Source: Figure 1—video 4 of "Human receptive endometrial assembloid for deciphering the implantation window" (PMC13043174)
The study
The authors dissociate endometrium from women of reproductive age, embed the cells in Matrigel and let them self-assemble into 3D assembloids containing gland-forming epithelium, stromal cells and immune cells. They compare hormone regimens intended to imitate phases of the menstrual cycle, including the window of implantation (WOI).

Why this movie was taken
It is part of the basic description of the cultures and shows the WOI regimen; a companion movie shows the control medium. In the methods, hormones start after about 7 days of growth: estradiol for 2 days, then estradiol, medroxyprogesterone acetate, cAMP, hCG, placental lactogen and prolactin for 6 days. Transmitted-light time-lapse at 100x (KEYENCE BZ-X800E) over 8 days, one panel, no fluorescent markers. Printed labels give the day range (first "WOI Day1~Day2", last "WOI Day6~Day8"). White arrows probably mark endometrial glands and yellow/orange arrows stromal cells, as in the paper's legend for a related movie. Frame interval and scale bar are not given; many frames are repeats.

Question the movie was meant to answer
How do the glands and the surrounding stromal cells behave, in size, shape and arrangement, during the WOI hormone treatment?

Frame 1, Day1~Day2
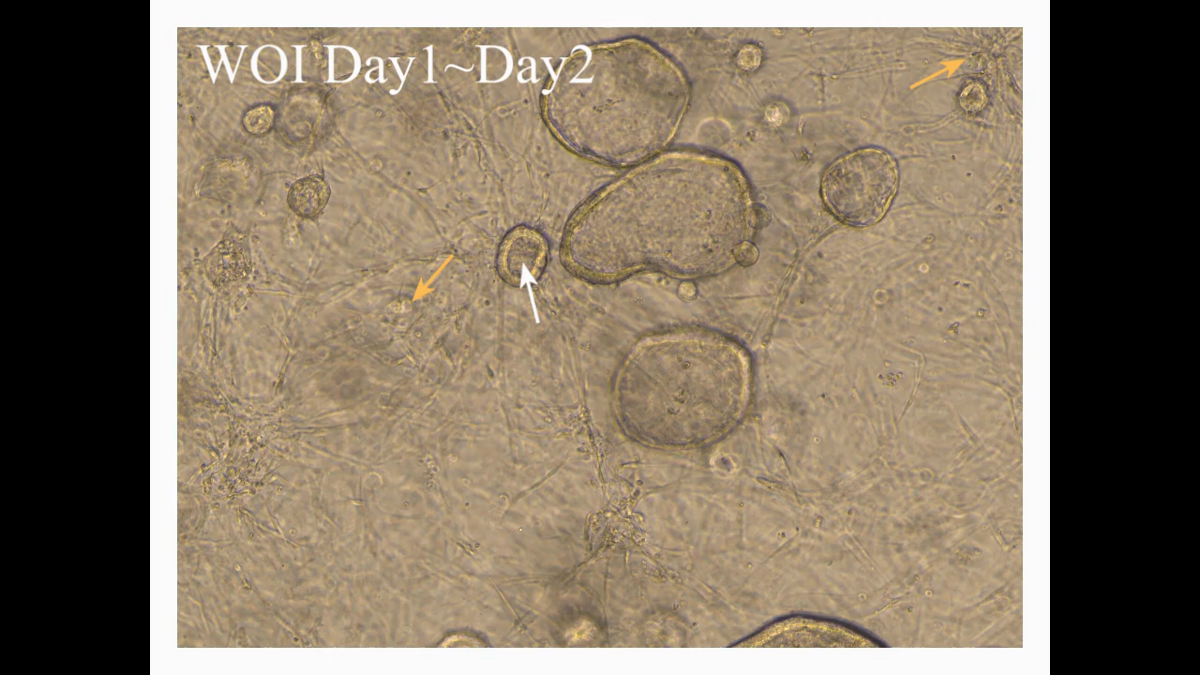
The endometrial epithelium has rebuilt itself as closed glands in Matrigel, each a polarized cell layer around a lumen, while stromal cells occupy the gel between them. In the uterus, estradiol drives both compartments to grow. Progesterone then turns the glands secretory and the stroma toward decidualization, partly through cAMP, preparing the tissue for an embryo. The regimen imitates that sequence, with medroxyprogesterone acetate as the progestin and hCG, placental lactogen and prolactin as pregnancy-related signals. The movie asks how gland and stromal form respond.

If the label counts from the first hormone, this is the estradiol priming phase, so what we see is mostly the product of the preceding week's growth. The glands differ widely in size: the one at the white arrow has a thick wall around a small lumen, whereas its large neighbours have a thin rim around a broad lumen, probably distended by fluid that the epithelium moves inward. Most are rounded, but one is bean-shaped, perhaps from local restraint, an earlier fusion or overlap. Three tiny round vesicles already sit against its margin, either buds or separate small cysts. Dark specks over some lumens may be shed cells or secretion. Stromal cells are already spindle-shaped and form a loose mesh with several dense, radiating clusters, one of them a knot below the glands; a strand, probably stromal, runs up to one gland. Immune cells cannot be identified without labels.

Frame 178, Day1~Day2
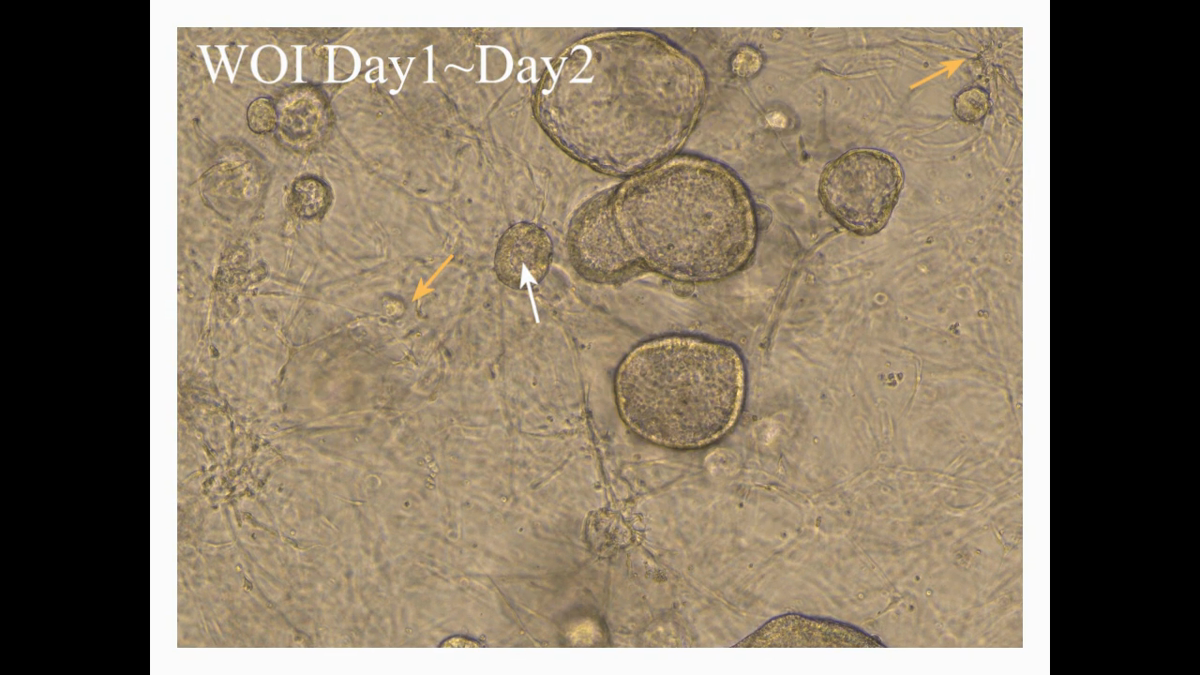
The glands are no longer behaving alike: some swell while others contract or fold. The uppermost large gland widens by about 15%, and the gland on the stromal strand grows about a tenth in projected area by the middle of the interval; both are consistent with fluid inflow and epithelial growth. The strand-side gland then reverses: the wall facing away from the strand flattens and dents briefly, and the gland is back near its starting area by the end. The bean-shaped gland shortens slightly, and from the middle of the interval a curved boundary sweeps inward from its margin, leaving a small lobe and a larger, rounder one. The wall is probably buckling inward as lumen pressure falls or the epithelium contracts, although two glands overlapping at different depths, one of them shrinking, could look similar. This does not settle whether the bean shape came from fusion. The lowest large gland also shrinks modestly and looks denser and more granular, perhaps because its cells pack more closely as it loses fluid, but a focus shift could add to that and to the less distinct lumen at the white arrow.

The stromal mesh, the knot below the glands and the straight strand above the knot keep their extent, so gland volume changes without visible stromal rearrangement. Estradiol cannot be singled out as the cause without the control.

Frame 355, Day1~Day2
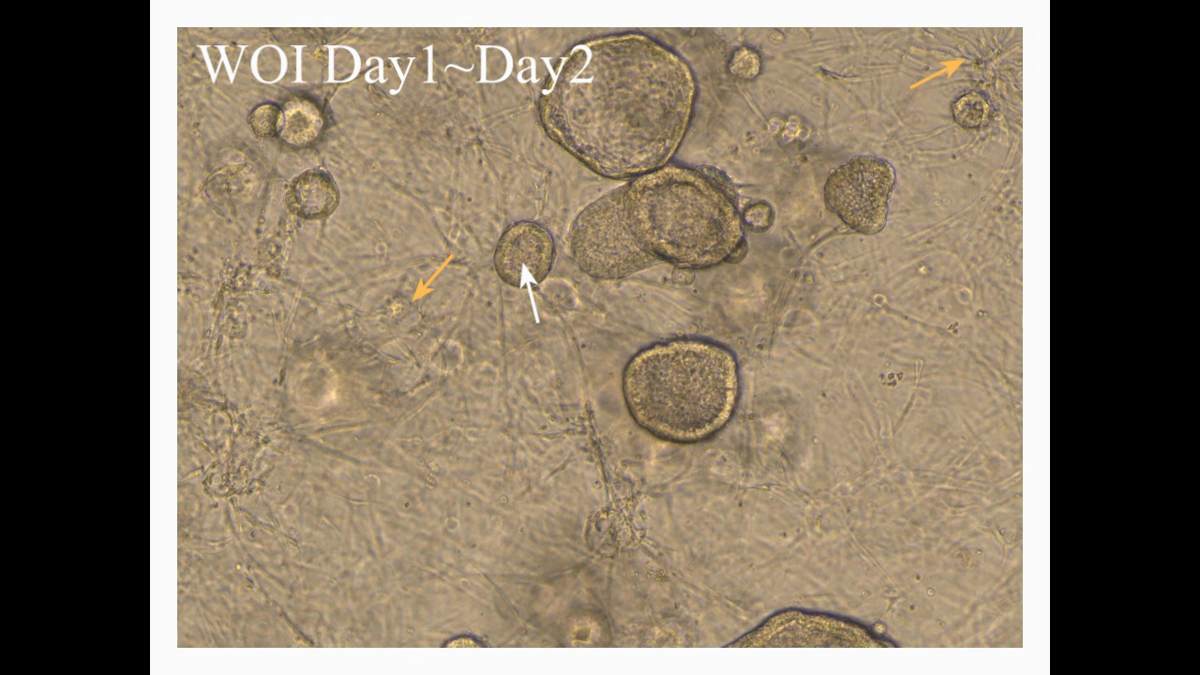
Contraction now dominates among the large glands, including the uppermost one, whose earlier widening has reversed. It and the lowest gland each narrow by about a tenth, gradually, and the lowest gland's rim thickens. Net fluid loss from the lumen would do this, as an epithelium released from stretch becomes taller; active contraction is also possible. The gland on the stromal strand dents again on the side away from the strand, early in the interval, and loses about a fifth of its projected area, becoming heart-shaped and densely granular, so its wall has probably buckled over a partly emptied lumen. The white-arrow gland holds its size.

In the two-lobed gland, the larger lobe shrinks and gains a thick inner ring, while the smaller lobe largely keeps its extent. This weakens my earlier inward-crease reading and favours separate lumens or two overlapping glands, though the ring could be infolded wall. As the larger lobe retreats, one of the small vesicles at its margin stands clear of it as a thin-walled sphere and does not shrink with it.

A bright body nearby resolves into several round cells, through separation, division or a change of focus. The stromal mesh and knot persist, so gland shrinkage happens without obvious stromal rearrangement.

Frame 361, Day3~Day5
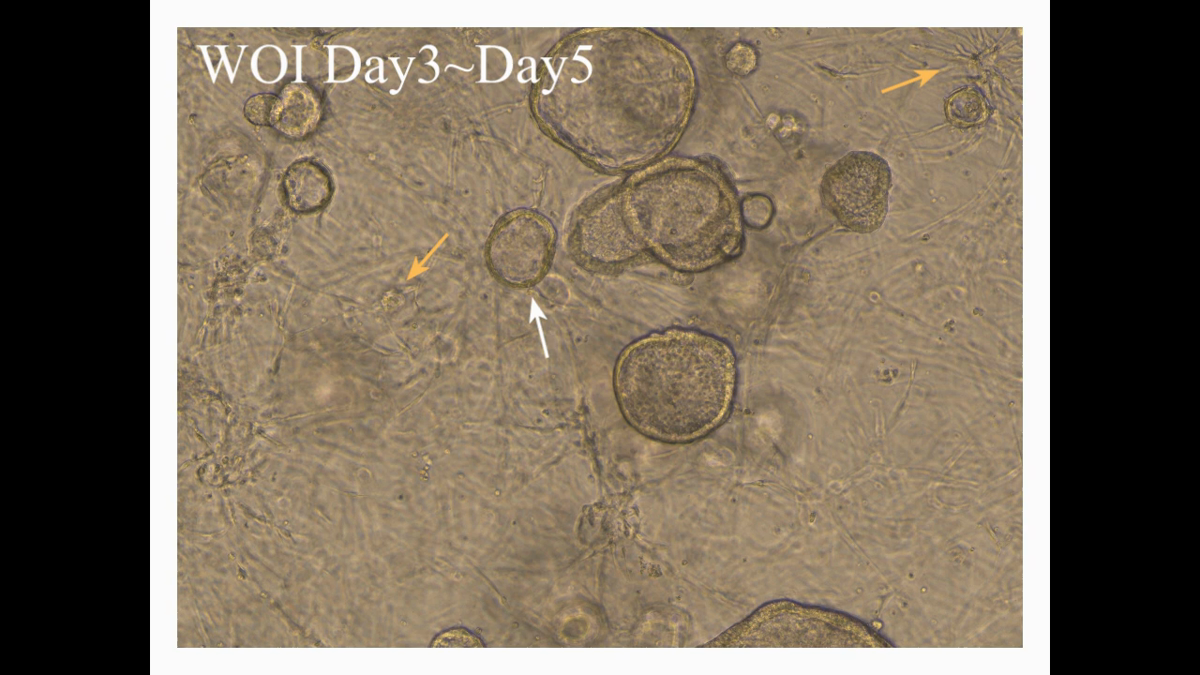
The contraction was not a lasting collapse: several glands are larger when the Day3~Day5 recording opens. The gland at the white arrow is wider by about a fifth, and its thick wall has become a thin, even rim around a clear lumen. Fluid entering the lumen and stretching the epithelium would explain both changes; sharper focus could clear the lumen but not enlarge the outline. The uppermost and lowest large glands have regained part of their lost width. The gland on the stromal strand looks rounder because its dent has flattened, but its width is unchanged and its lumen is still granular, so it has barely refilled.

The recording is cut here, so hours may be missing. If days count from the first hormone, the progestin, cAMP and pregnancy hormones have now been added. In gallbladder organoids, raising cAMP causes chloride-dependent swelling, though swelling persists without CFTR at the apical membrane (PMC9171199), so cAMP-driven secretion is plausible but its channel is open. Against a hormone-specific step, the arrowed gland in the control movie widens by a similar fraction across the same join. Fresh medium, growth or unrecorded time could therefore account for it.

In the two-lobed structure, two complete outlines now cross, favouring overlapping glands over one folded wall. The stromal mesh, knot and strand largely persist, with no clear rounding that would indicate decidualization.

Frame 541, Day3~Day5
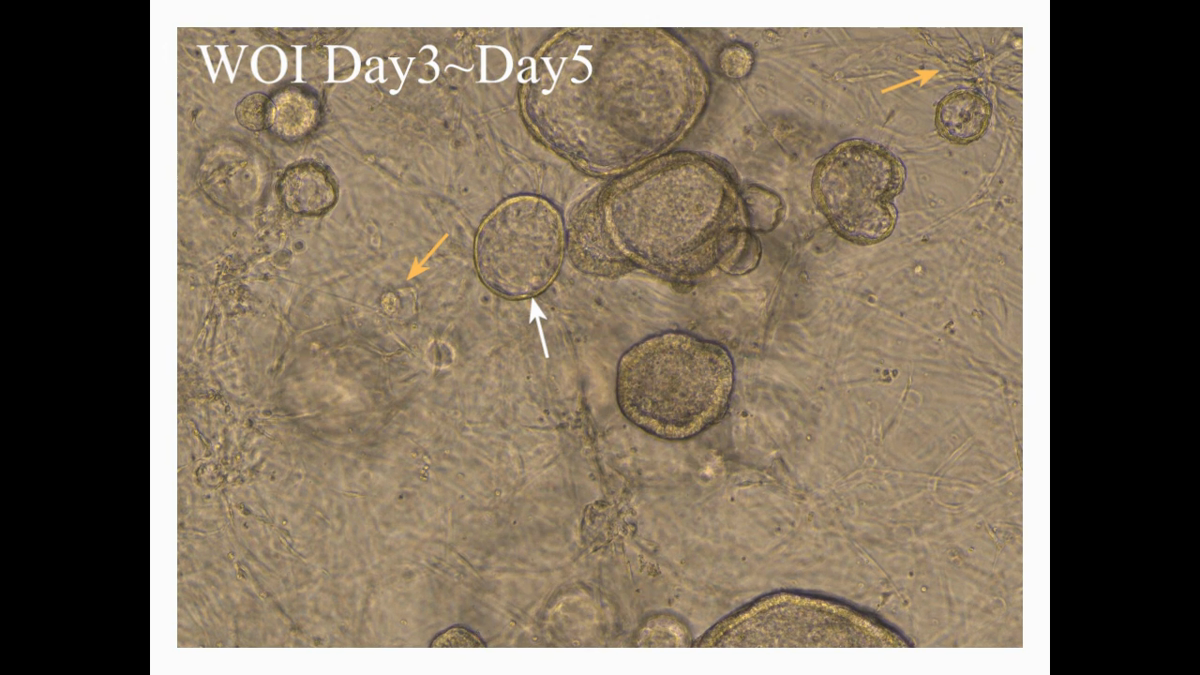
Most glands keep inflating, but each sets its own pace. The gland at the white arrow widens steadily by about 30% behind a thin rim, the uppermost by about 12–15%, and the small gland beside the radiating stromal cluster also grows. Sustained fluid secretion with some proliferation would explain this. The lowest large gland in full view goes the other way, narrowing about 5% as its rim thickens, although it shares the same medium. Local differences in secretion, leakage or wall tension therefore probably matter.

The dented gland's rounding was brief: its notch returns early and deepens while the gland widens by about a third and its lumen clears. This argues against simple buckling over an emptying lumen. A tethered or infolding stretch of wall is more likely.

In the overlapping glands, the thick ring spreads across its neighbour, and two of the small vesicles present at their edge since Day1~Day2 enlarge behind thin walls. They are therefore growing structures already in place, either early buds or small separate cysts, and not outgrowths that began with this hormone phase. The stromal mesh and knot persist without visible decidual rounding; the strand blurs, possibly through focus.

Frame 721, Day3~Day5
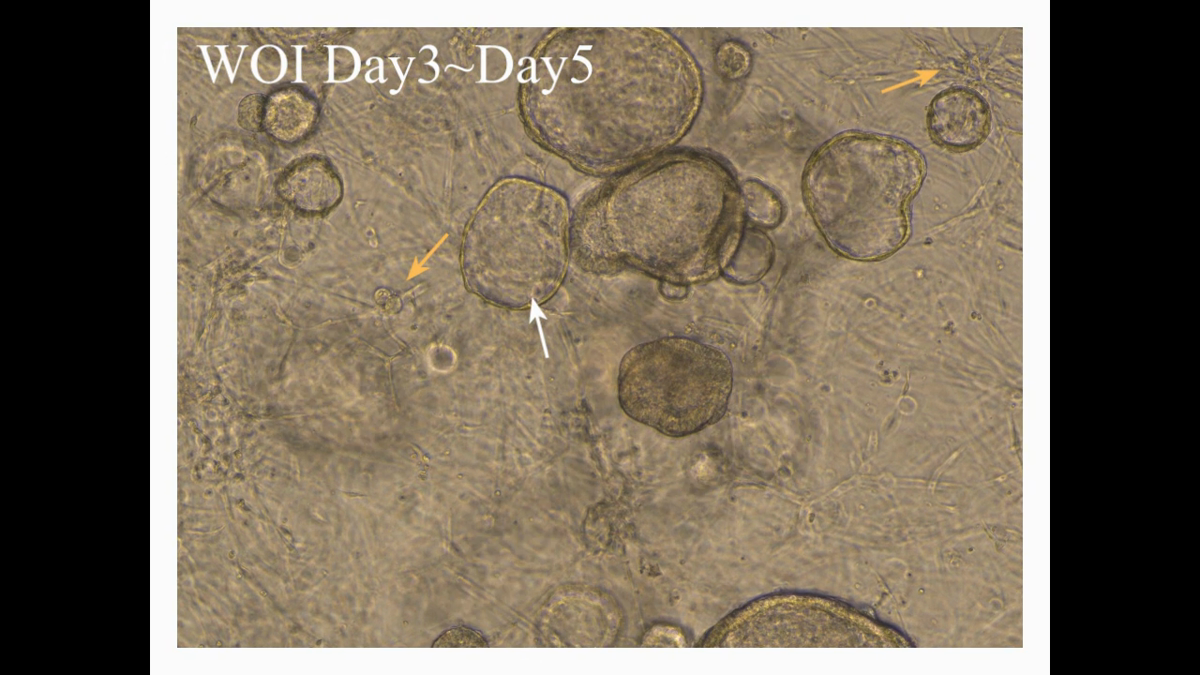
Gland inflation is now diverging more strongly, so the shared medium evidently does not impose one behaviour. The gland at the white arrow gains another fifth in width and flattens against its neighbour, while the notched gland widens by about a third and its cleft broadens into an open dent of about the same depth. Rising lumen volume is probably drawing out the wall on either side of the notch faster than the notch itself, which weakens a fixed tether but leaves a stiffer or contractile patch possible. The uppermost gland stalls and shrinks slightly.

The lowest gland in full view nearly keeps its width but loses its clear rim and becomes densely granular throughout. Its lumen may be filling with secretion or shed cells, or its wall may be thickening; a focus change could contribute.

On the overlapping glands, the lower marginal vesicle enlarges, and the third, which has sat at their edge as a tiny round body since the start, now swells into a thin-walled vesicle partway through. Because all three were there before the later hormones, their growth does not show new budding. It fits separate small cysts or old buds inflating in turn; continuity of the lumens is not visible.

Stromal cells show clearer long, branching processes, partly perhaps through focus, and still no obvious decidual rounding.

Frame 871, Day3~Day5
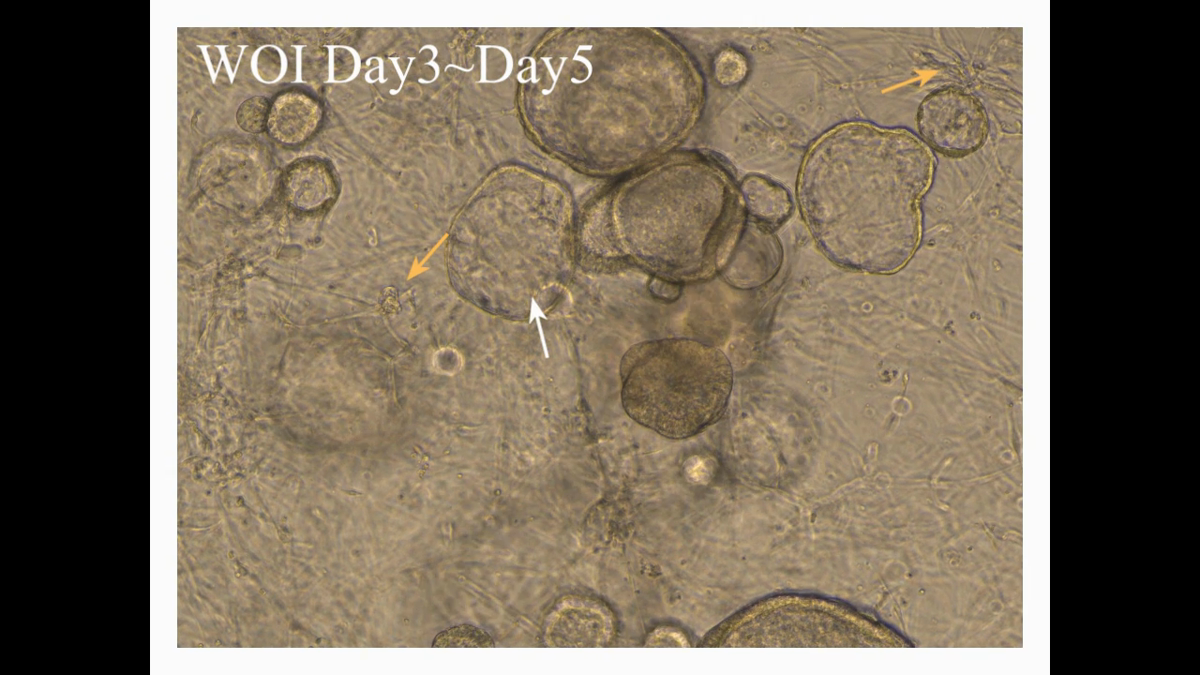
Fluid accumulation and probably growth still enlarge some glands, while others have stopped. The gland at the white arrow widens by about 15% and bulges between its neighbours; the notched gland widens by about 10% and lengthens more. As it fills, its open dent is gradually drawn out to a small kink, roughly two-thirds as deep as before, with the wall bulging on either side. Lumen pressure therefore probably unfolds this stretch of wall, but less readily than its surroundings, which keeps local stiffness or attachment possible. The uppermost gland barely changes.

The dense gland also keeps its size, but a curved boundary emerges across it midway through. This could be an infolded wall or an overlapping lobe, so filling with secretion is not the only explanation for its density.

On the overlapping glands, the lower vesicle enlarges and its outline briefly appears to continue across the larger gland's edge, which favours an overlapping cyst. A small round vesicle beside the white-arrow gland, faintly visible there since Day1~Day2, becomes clear as the expanding gland reaches across it, so it is not newly formed. Stromal cells remain elongated in a persistent mesh, without clear decidual rounding.

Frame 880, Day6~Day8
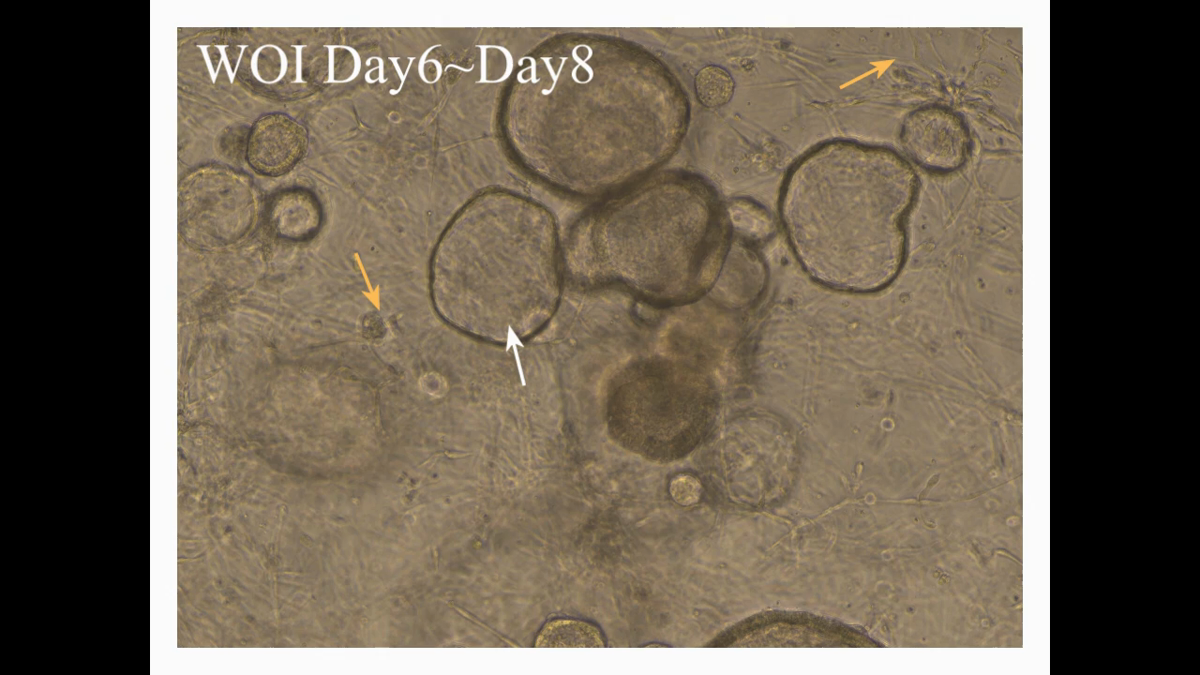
The glands carry nearly the same volume across the join into the last labelled stage. The gland at the white arrow, the uppermost gland and the notched gland each differ by only a few percent in width. That does not show that inflation has stopped: at the pace of the preceding clip, a single image-to-image step would add only a few percent, so continued slow filling fits equally well. No large swing is needed to connect the two clips, although a brief one between them could have been missed. Their darker, thicker-looking rims fit a change of focus and do not show the epithelium growing taller.

The notched gland keeps a dent of about the same depth at the same stretch of wall. The dense gland appears rounder and remains opaque, but its inner boundary is lost with the focus change, leaving infolding and overlap unresolved.

Stromal cells keep their thin processes, mesh and radiating cluster, while the knot below the glands is now out of focus. Late in treatment there is still no obvious decidual rounding. In vivo, morphological decidual cells appear only as the implantation window closes (PMC8523170), so decidual gene expression could change without it.

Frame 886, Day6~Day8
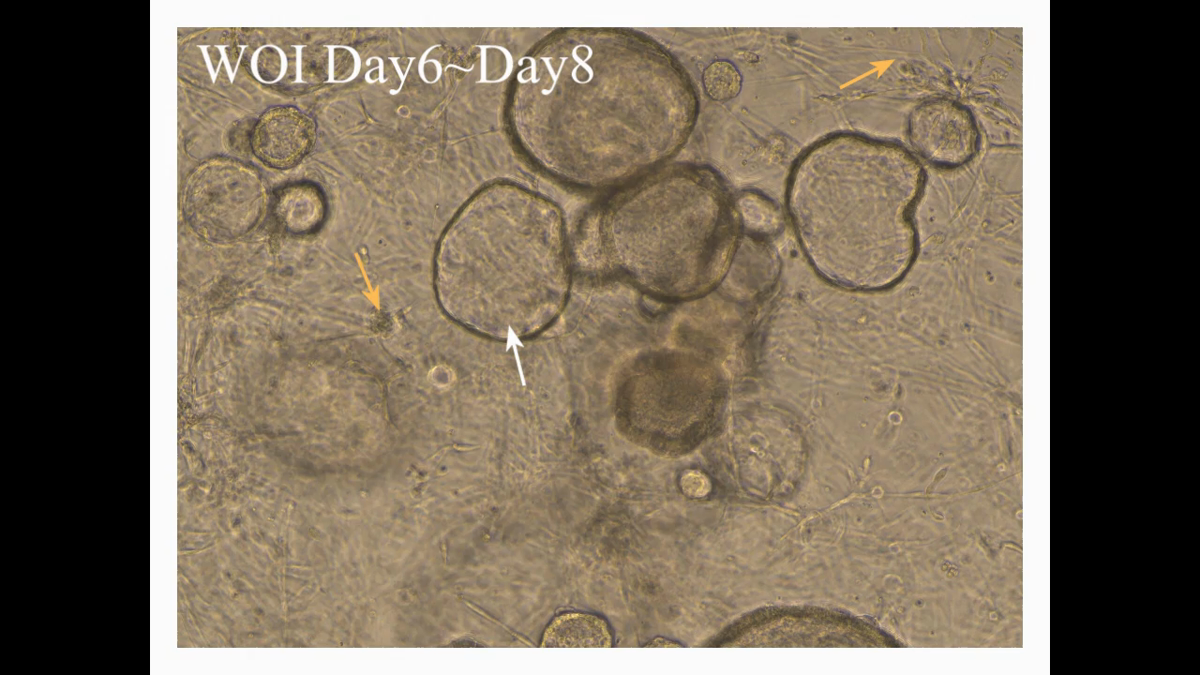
The glands go on filling as the last stage begins. The gland at the white arrow and the notched gland each gain roughly 4–5% in projected area between two successive images, while the uppermost changes little. With 72 distinct images covering three labelled days, that step is probably about an hour, so a few percent is a fast rate and not a plateau. Part of it could come from the focus settling and the field shifting after the join, but the outlines enlarge in both length and width at the white arrow, which favours real fluid entry.

The notched gland's crease looks darker and crisper, yet its depth is unchanged, so better focus explains this more simply than new folding. The crease remains at the same stretch of wall, which keeps local stiffness, contractility or a compliant attachment to matrix or stroma in play.

The dense gland keeps its size, but a thick, scalloped rim can now be told from a paler centre. This favours a thick or folded epithelium around a remaining lumen over complete filling with secretion, though clearer focus contributes. The overlapping glands and their vesicles persist, with no visible merging.

The stromal mesh and radiating cluster remain, their cells still slender. Attributing the gland behaviour to hormones still needs the control.

